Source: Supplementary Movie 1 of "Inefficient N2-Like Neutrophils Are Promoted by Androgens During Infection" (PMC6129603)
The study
The authors change androgen levels or androgen signalling in rats and mice, trigger inflammation with bacteria, bacterial lipopolysaccharide (LPS) or thioglycollate, and examine neutrophil recruitment and behaviour in the prostate, peritoneum and liver.

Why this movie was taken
The liver serves as a site not dependent on androgens. C57BL/6 mice received flutamide, an antiandrogen (7 mg/kg/day, left panel), or testosterone (10 mg/kg/day, right panel) for 3 days, then one intraperitoneal LPS injection (0.5 mg/kg). Six hours later a FITC anti-Ly-6G antibody was injected intravenously and the exposed liver of the anaesthetised mouse was filmed by confocal intravital microscopy with a 10X objective. Green marks Ly-6G-positive neutrophils; the paper does not say what the red signal is. The printed clock runs from 0.00 to 10.00 min over 41 frames, so about 15 s apart if evenly spaced. No scale bar is visible in the frames supplied.

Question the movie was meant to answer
Does the number of neutrophils in the liver sinusoids after LPS differ between flutamide-treated and testosterone-treated mice, and if so how?

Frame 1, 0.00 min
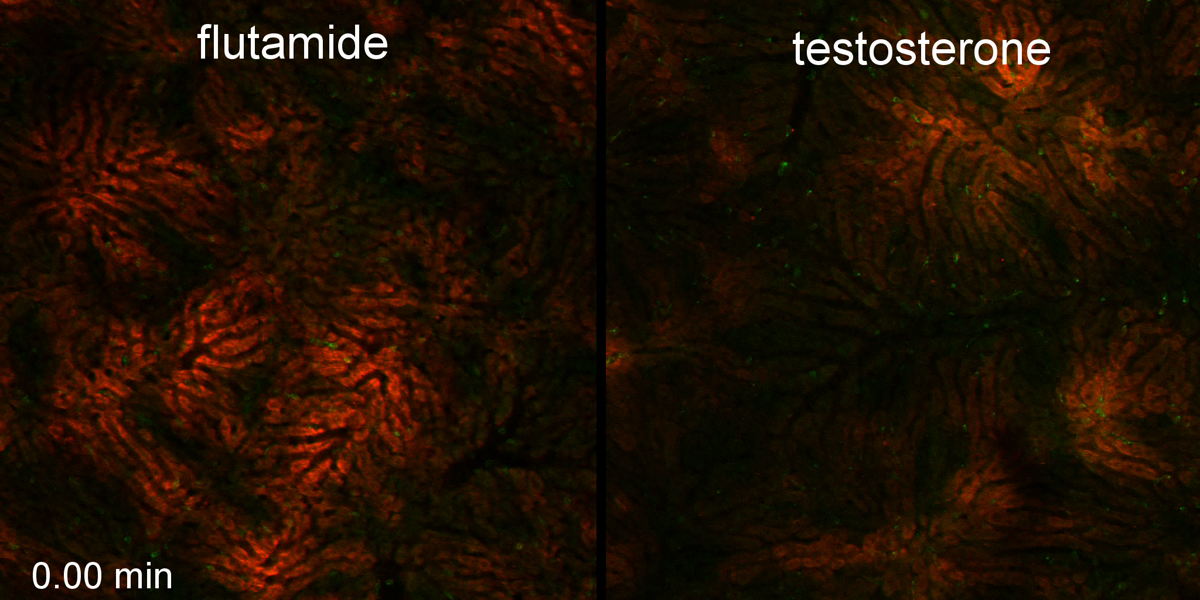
The liver is built here from plates of hepatocytes separated by sinusoids, narrow capillaries that carry portal and arterial blood toward the central venules. The plates show up in the second signal, which the paper does not identify and is probably largely hepatocyte autofluorescence. The sinusoids are the unlit channels between them, converging on wider vessels that I cannot securely call portal or central.

In other LPS studies, neutrophils stop directly in these low-shear vessels without needing to roll first, mainly through CD44 binding to hyaluronan on the endothelium [PMC4330908]. Six hours after LPS, the experiment asks whether blocking or raising androgen signalling alters this sequestration in an organ chosen as androgen-independent.

At clock zero both livers already hold many neutrophils: about 90 Ly-6G-positive points stand out in the flutamide-treated field and about 100 in the testosterone-treated one. The testosterone-treated liver has more of the bright ones (roughly 40 against 25), along the sinusoids and larger vessels, while those under flutamide are fainter and easily lost among bright plates. That difference in brightness is not yet evidence of an androgen effect: antibody may still be binding, and each panel samples one unevenly lit field. One frame cannot separate arrested neutrophils from those passing in the blood.

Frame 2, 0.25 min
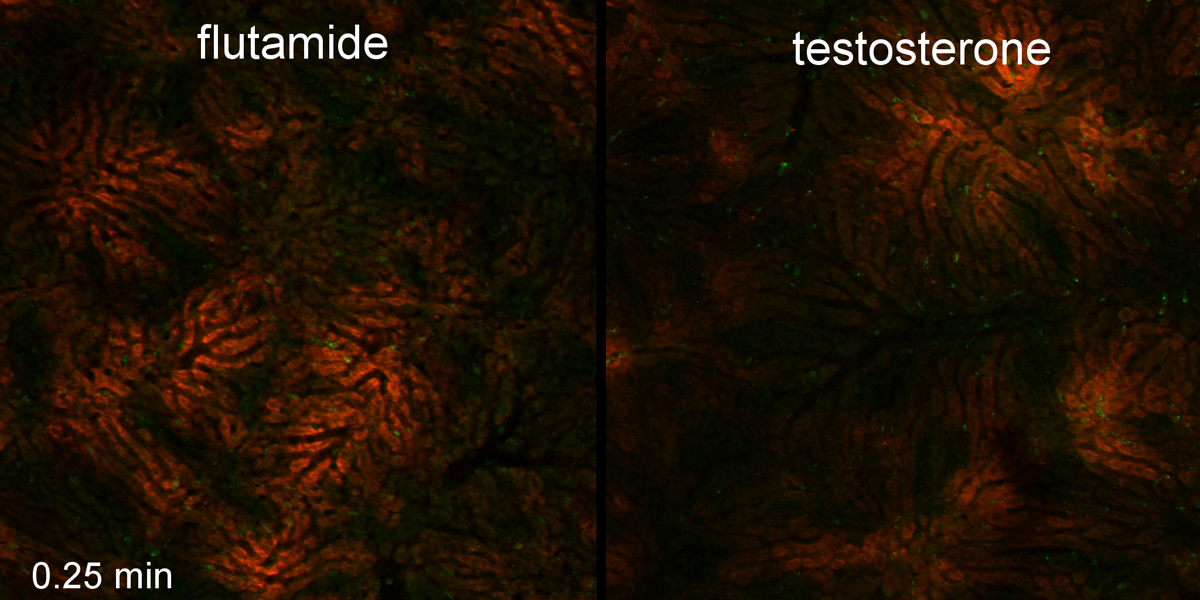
The neutrophils that can be matched between the two frames are held in place. In both livers the distinct Ly-6G-positive spots keep their positions relative to the neighbouring hepatocyte plates for 15 s, including the small cluster among the bright plates of the flutamide-treated liver. Blood crosses a sinusoid in seconds, so a cell carried freely in the flow would have left its place. These cells are therefore probably adherent or mechanically lodged, although cells passing quickly between frames would be missed, and slow crawling of a few micrometres would hardly show at this magnification.

The fainter patches in the flutamide-treated liver also recur in place, so at least some are real structures rather than noise. Persistence cannot tell weakly labelled neutrophils from autofluorescent resident cells. Neither liver shows clear new arrivals, and the slight change in plate brightness is probably focus or tissue motion. The difference between treatments is unchanged.

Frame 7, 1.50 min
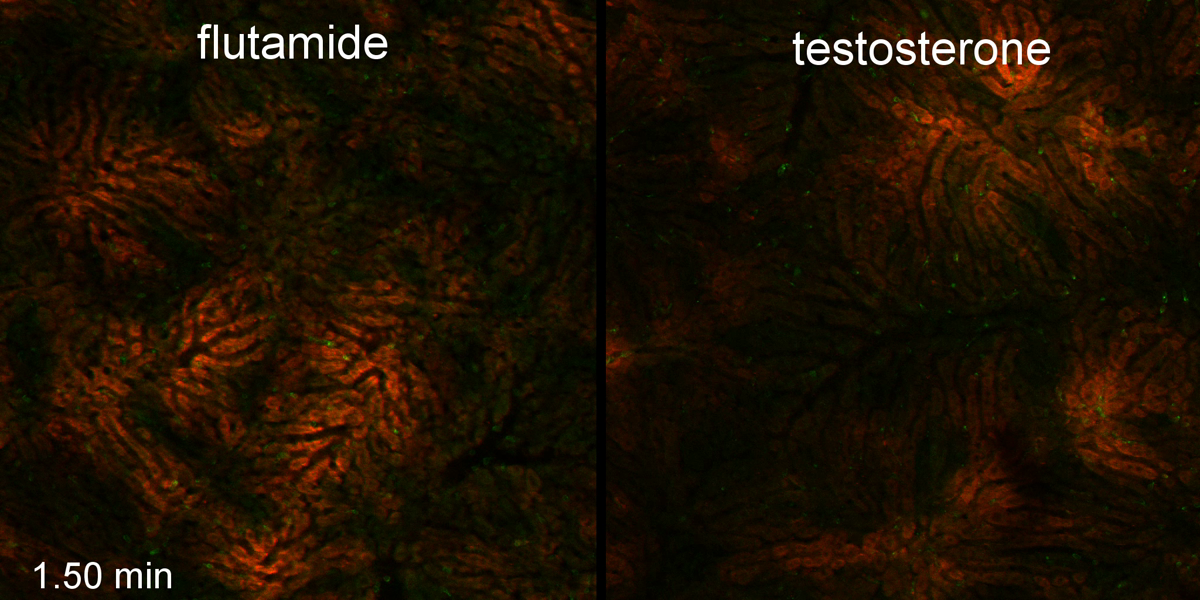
Most neutrophils stay held in both livers, but a few now crawl and at least one new cell lodges. About 95% of the labelled points present at 0.25 min are still there 75 s later, including the cluster between the hepatocyte plates of the flutamide-treated liver.

In the testosterone-treated liver a compact bright cell with a fainter extension advances about one cell width along a sinusoid while its neighbours and the plates stay fixed. A second, drawn out into a thin strand, pulls clear of the cell beside it and moves between the plates. A polarised shape and slow progress fit crawling on the vessel wall. In other endotoxaemia work CD44 supports neutrophil spreading and the start of crawling as well as adhesion [PMC4330908].

In the flutamide-treated liver a labelled cell appears at 1.00 min in a sinusoid that was empty 15 s before, and it stays. The plates around it look the same, so it was probably carried in by blood and caught. One or two such captures leave the total almost unchanged, so there is no wave of recruitment under either treatment.

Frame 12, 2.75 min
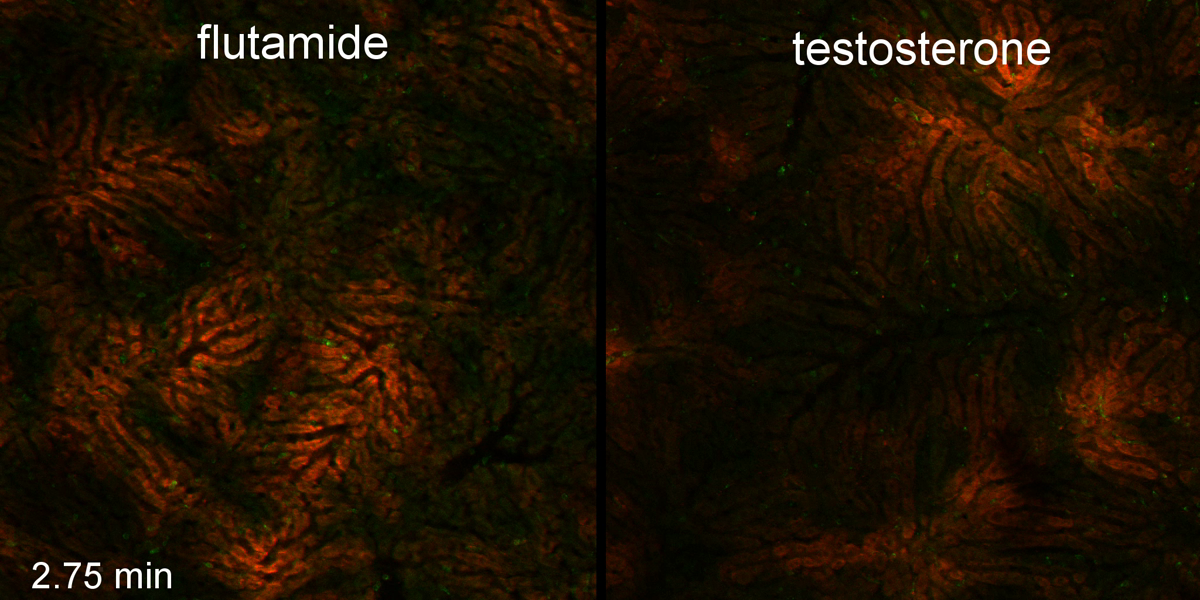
Neutrophils in the testosterone-treated liver are crawling, while the total held there barely changes. About nine of 95 followed cells shift by a cell width or more in these 75 s. The polarised cell in the sinusoid advances by about two widths with its faint extension still attached, the strand-like cell moves on between the plates, and a round cell beside a hepatocyte plate slides away along it. A labelled cell on the wall of a wider vessel also creeps steadily. The plates and many neighbouring labelled cells do not move, so tissue drift does not explain this.

In the flutamide-treated liver only about one of 102 cells shifts as far, and the Ly-6G-positive pair between the hepatocyte plates keeps its place with slight flicker. Its imaged plane changes at least as much as the other field's, so a depth shift alone should not create the contrast. Fainter cells in that field are harder to follow, however, and this is one animal each.

Most cells in both livers remain arrested. Because LPS was given six hours earlier, their number probably reflects recruitment before filming.

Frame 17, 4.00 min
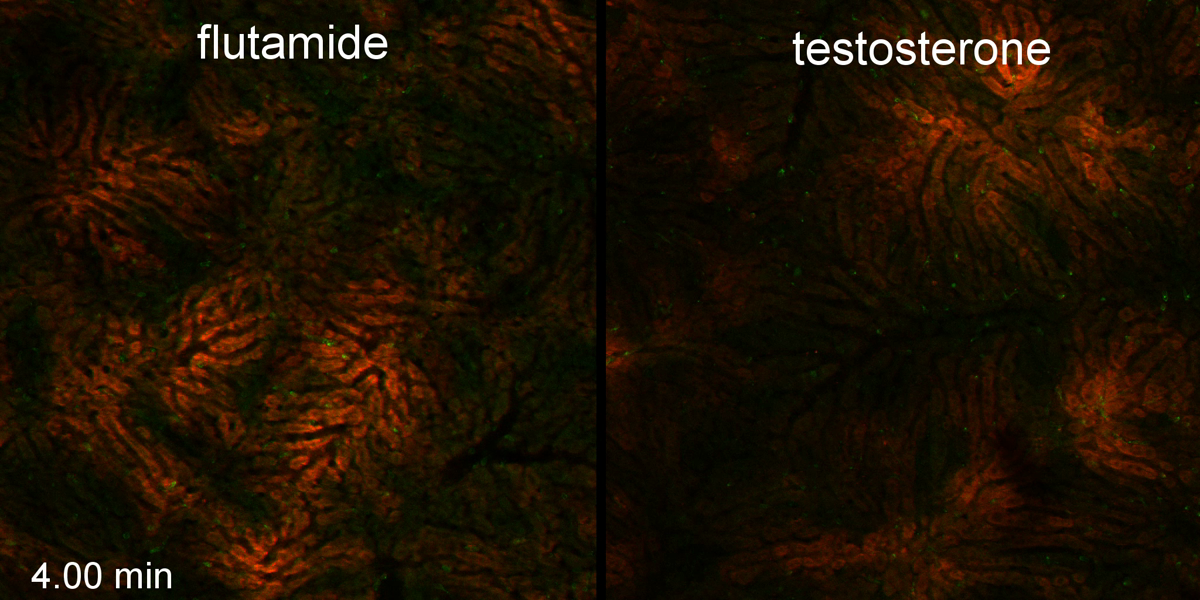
Crawling continues in the testosterone-treated liver while the sequestered population stays about the same size. Some six of 91 followed cells shift by a cell width or more in these 75 s: the polarised cell goes further down its sinusoid, and the labelled cell on the wall of the wider vessel keeps creeping the same way. The others hold their places, so arrest and crawling coexist, as expected if adherent neutrophils patrol the wall before settling or moving on.

In the flutamide-treated liver the paired Ly-6G-positive spots between the hepatocyte plates stay put, and nearly all other cells do too. At least one faint spot brightens gradually into a rounded cell, which could be a neutrophil moving up into the imaged plane rather than one arriving.

The cells stay scattered and do not gather into a growing cluster, so nothing here suggests the local swarming seen around focal injury in other studies. That fits a diffuse LPS stimulus, which would probably activate endothelium throughout the liver. No difference in recruitment is visible between the treatments.

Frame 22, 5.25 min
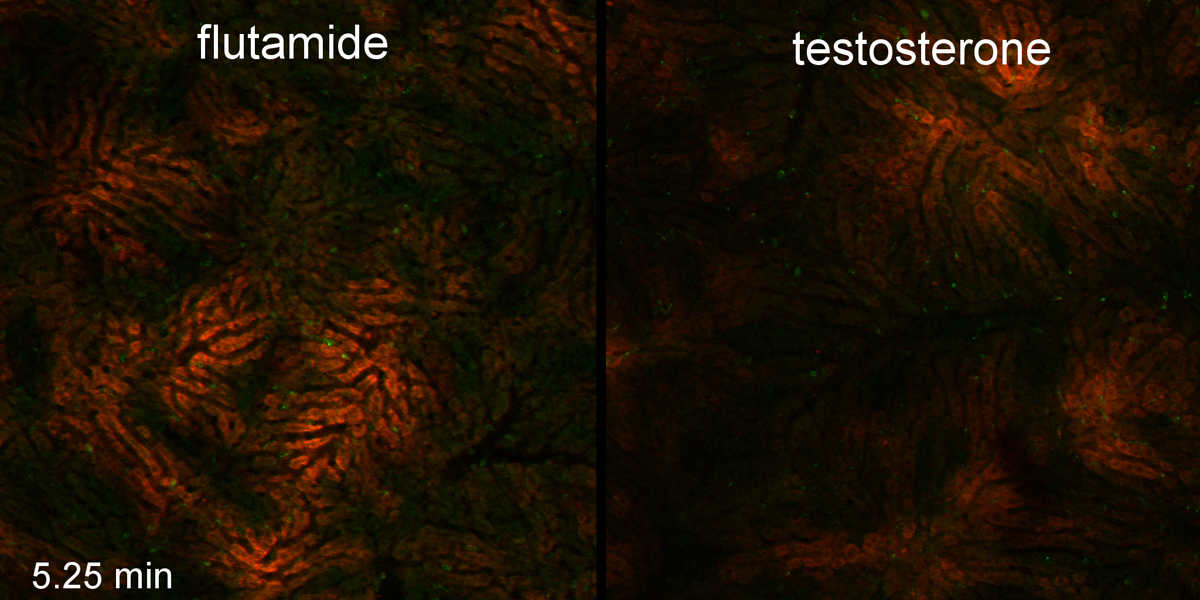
The flutamide-treated liver gains and loses single neutrophils here, so its stable total hides some exchange. At 4.75 min a labelled cell that had sat between the hepatocyte plates disappears within 15 s. In the same frame another appears about nine cell widths away, in a gap that had been empty, and then brightens and stays. The plates around both sites look the same before and after, so focus is an unlikely cause. One neutrophil may have let go and caught again further along, or one may have left as another lodged. The Ly-6G-positive pair nearby is still in place past five minutes.

In the testosterone-treated liver most cells persist and a few still crawl: the cell on the wall of the wider vessel creeps on, and the polarised cell in its sinusoid slows. The vessel's finer branches blur slightly as the imaged depth begins to shift, so some faint cells could drop out of view without detaching.

For the population, adhesion still outlasts the interval in both livers. Single captures and releases are too few to show a difference between treatments.

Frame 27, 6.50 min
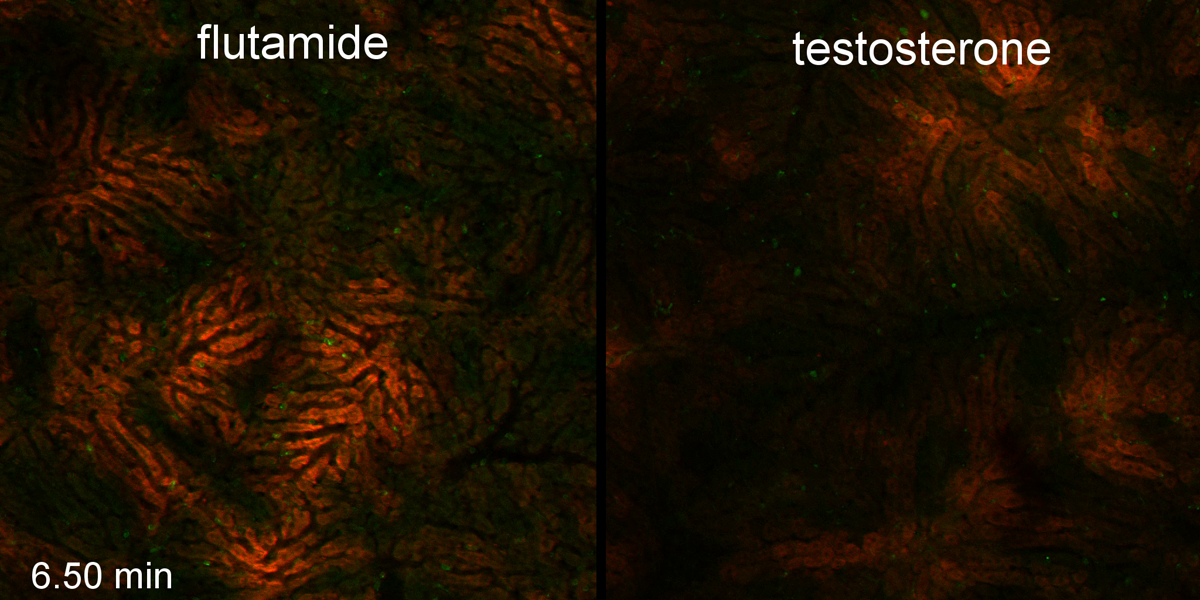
Another neutrophil lodges in the flutamide-treated liver. At 5.50 min a bright Ly-6G-positive cell appears between two hepatocyte plates where nothing was labelled 15 s earlier, reaches nearly full brightness at once and stays. The plates beside it are unchanged, so blood flow probably delivered it and it stuck. It lies in the same group of plates as the cell that appeared at 4.75 min, which also remains. By 6.50 min a small spot near them has drawn out along its sinusoid, as a spreading neutrophil would, though a depth shift could also reveal more of it. The Ly-6G-positive pair holds its place.

In the testosterone-treated liver the plates dim, the sinusoids lose contrast and about a fifth of the labelled points fade from view, including several bright ones. A few larger points brighten meanwhile, which bleaching would not do, so the imaged plane is probably shifting. Detachment of some cells cannot be excluded. The crawling seen earlier has largely stopped or passed out of the plane.

One captured cell is a real event but not a wave, and it does not show faster recruitment under flutamide.

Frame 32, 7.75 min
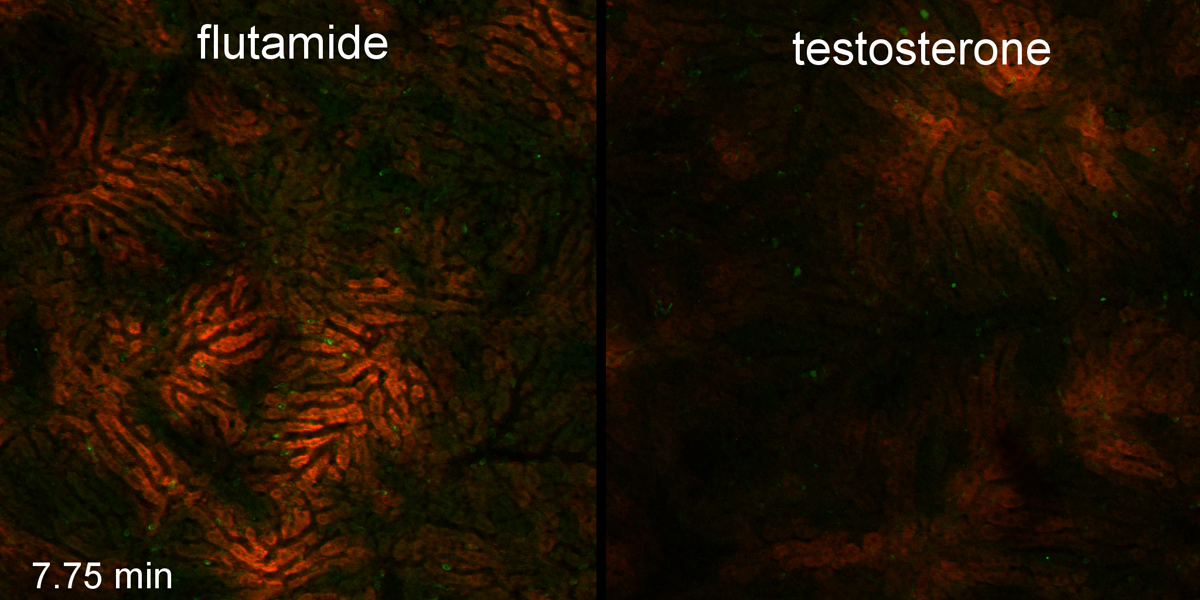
Neutrophils in the flutamide-treated liver stay sequestered, with no sudden arrivals or departures over these 75 s. The Ly-6G-positive pair, the two cells that lodged between the plates around five minutes and the elongated cell near them all hold their places. Staying put for two minutes or more after capture fits firm adhesion or wedging rather than a pause in transit. Autofluorescent resident cells remain possible for the faintest points.

In the testosterone-treated liver the hepatocyte plates fade further and about a fifth of the labelled points fade with them, including bright ones above the wide vessel. A few larger points stay bright or gain. Loss that is gradual and spread over the field, together with the plates, suggests the imaged plane is leaving these sinusoids rather than that neutrophils are being released. The labelled cell on the wall of the wider vessel still creeps along it.

The two fields are therefore becoming harder to compare: one loses depth and brightness while the other keeps sharp plates. Nothing here shows a difference in recruitment.

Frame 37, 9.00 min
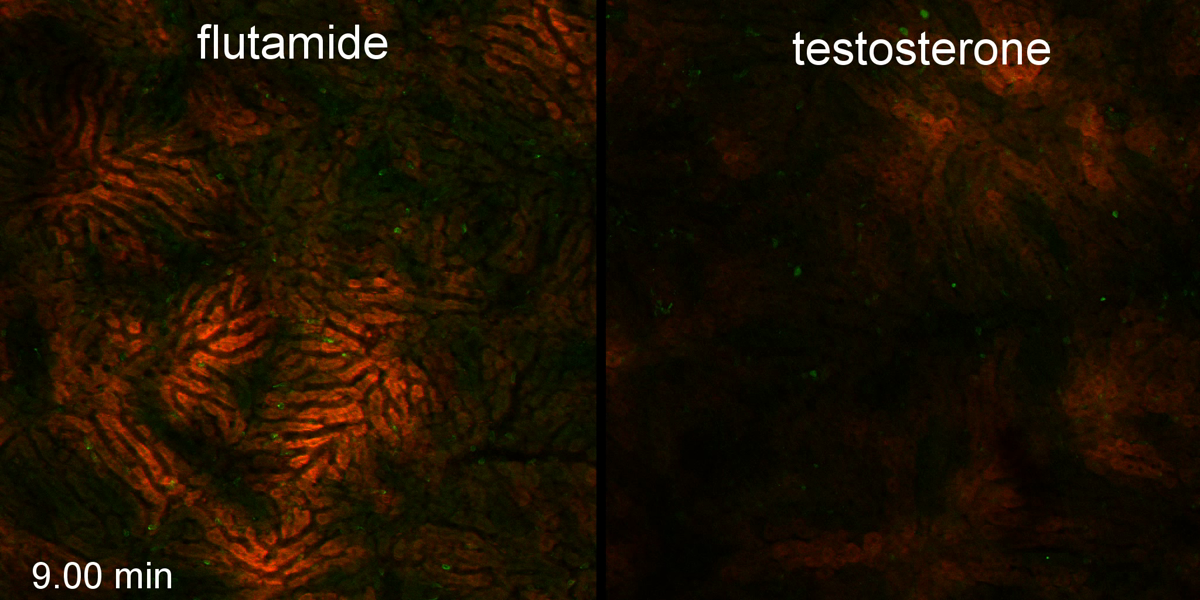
Neutrophils remain sequestered in the flutamide-treated liver. The Ly-6G-positive pair, the two cells that lodged near five minutes and the elongated cell beside them stay in or beside the same sinusoids, with no sudden arrival or release. Retention of the pair to nine minutes probably reflects firm adhesion or trapping, although the movie still cannot say which. In the wide vessel of this field, a ring-like labelled cell on the wall changes shape and shifts slightly, so at least one cell there is not fixed.

In the testosterone-treated liver the plates dim further and more labelled points fade, so a shrinking set of cells can be judged. Those still sharp mostly hold their places, while the cell on the wall of the wider vessel goes on creeping in the same direction. A drift in depth explains the shared fading without hepatocyte injury, for which there is no independent sign.

By eye, the two fields show no convincing difference in neutrophil number that depth and brightness could not produce. That would fit androgen-independent sequestration in the liver, but single fields cannot establish it.

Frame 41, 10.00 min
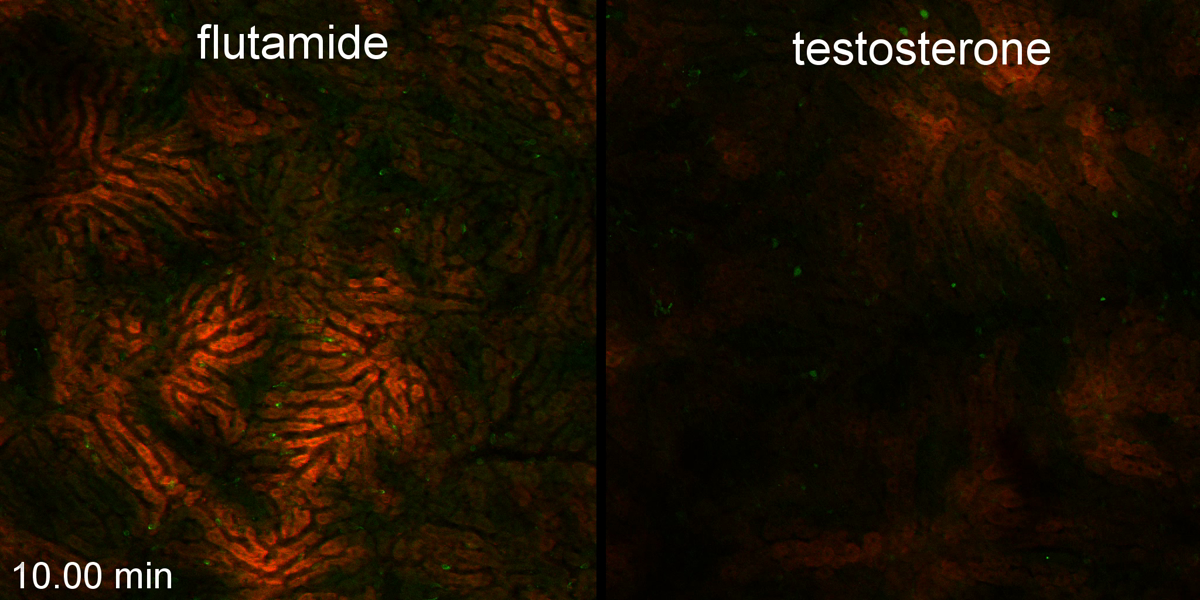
Neutrophils stay sequestered in the flutamide-treated liver to the end of filming, with no clear net recruitment or release in this last minute. The Ly-6G-positive pair and the cells lodged in nearby sinusoids hold their places, among them the elongated cell stretched along its sinusoid, whose shape hardly changes. One of its neighbours looks slightly more compact at 10.00 min, which a small depth shift could produce.

In the testosterone-treated liver the plates are now dim and few sinusoids can be traced. The points still in view are mostly larger, and nearly all keep their places, but many of the small cells seen at the start are no longer visible. Because the plates faded with them, this probably reflects the imaged depth more than neutrophil loss.

The movie therefore shows lasting retention after LPS under both treatments, probably by adhesion or trapping established before filming, with a little crawling and an occasional capture on top. Neutrophil numbers do not differ convincingly, consistent with androgen-independent sequestration. One unevenly bright field per treatment cannot exclude a modest effect, which would need counts across animals.

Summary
Hepatocyte plates border sinusoids, the narrow capillaries through which blood crosses the liver. In other LPS studies neutrophils stop there without rolling, mainly through CD44 binding to hyaluronan on the endothelium [PMC4330908]. Here, six hours after LPS, roughly a hundred Ly-6G-positive points are already present in each field at 0.00 min, so most recruitment probably preceded filming. Most cells then stay beside the same plates for minutes, too long for free flow and consistent with adhesion or trapping.

The held population is not entirely still. In the testosterone-treated liver several polarised cells crawl along sinusoids, mainly in the first four to five minutes, and one creeps along the wall of a wider vessel throughout. In the flutamide-treated liver single cells appear in empty sinusoids within 15 s at 1.00, 4.75 and 5.50 min and stay, and another vanishes at 4.75 min. Neither liver shows swarming or a wave of arrivals.

After about five minutes the testosterone-treated plates blur and dim, and many small labelled points fade with them while a few larger ones brighten. A change in imaged depth is likelier than release, though some detachment cannot be excluded. The flutamide-treated plates stay sharp, but their pattern also changes slowly with depth.

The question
The movie answers this only partly. Both treatments leave neutrophils in the liver after LPS, and I see no convincing, sustained difference in number. At 0.00 min, before the late loss of detail in the testosterone-treated field, the fields hold about 90 (flutamide) and 100 (testosterone) distinct points, with more bright ones under testosterone. By 10.00 min the flutamide-treated field still shows about 105 and the testosterone-treated one about 45, but that field's tissue signal has also fallen by a third. The ranking thus follows focus and brightness, and the late counts are not reliable. The result is compatible with androgen-independent sequestration in the liver, but one field per treatment cannot establish equivalence or exclude a modest effect. That needs blinded counts at matched depth across several animals.

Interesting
First, crawling is commoner in the testosterone-treated field: between 0.25 and 2.75 min about 15 of 92 followed cells move more than a cell width, against 3 of 91 under flutamide. Androgen signalling might change how adherent neutrophils behave without changing how many lodge. Fainter cells, different depths or chance between two animals could also explain it. Confidence is high that some cells crawl and low that treatment is the cause. Tracking at higher magnification in several mice per group, with vessel labelling, would decide.

Second, the captures near 4.75 and 5.50 min fall within one small group of parallel sinusoids. This could mark locally stickier endothelium or simply a well-perfused, well-focused patch; the cell lost at 4.75 min may even be the one that lodged there. Confidence is moderate for the captures and low for a hotspot. Faster imaging with a flow tracer would test it.

Third, a branched, V-shaped signal in the testosterone-treated liver is present faintly from 0.00 min and becomes clearer by 10.00 min without moving. It could be stretched neutrophils, a resident cell or autofluorescent matrix. Confidence is high that it is a real, fixed structure and low on its identity. An isotype control, a second neutrophil marker and F4/80 labelling would separate these.

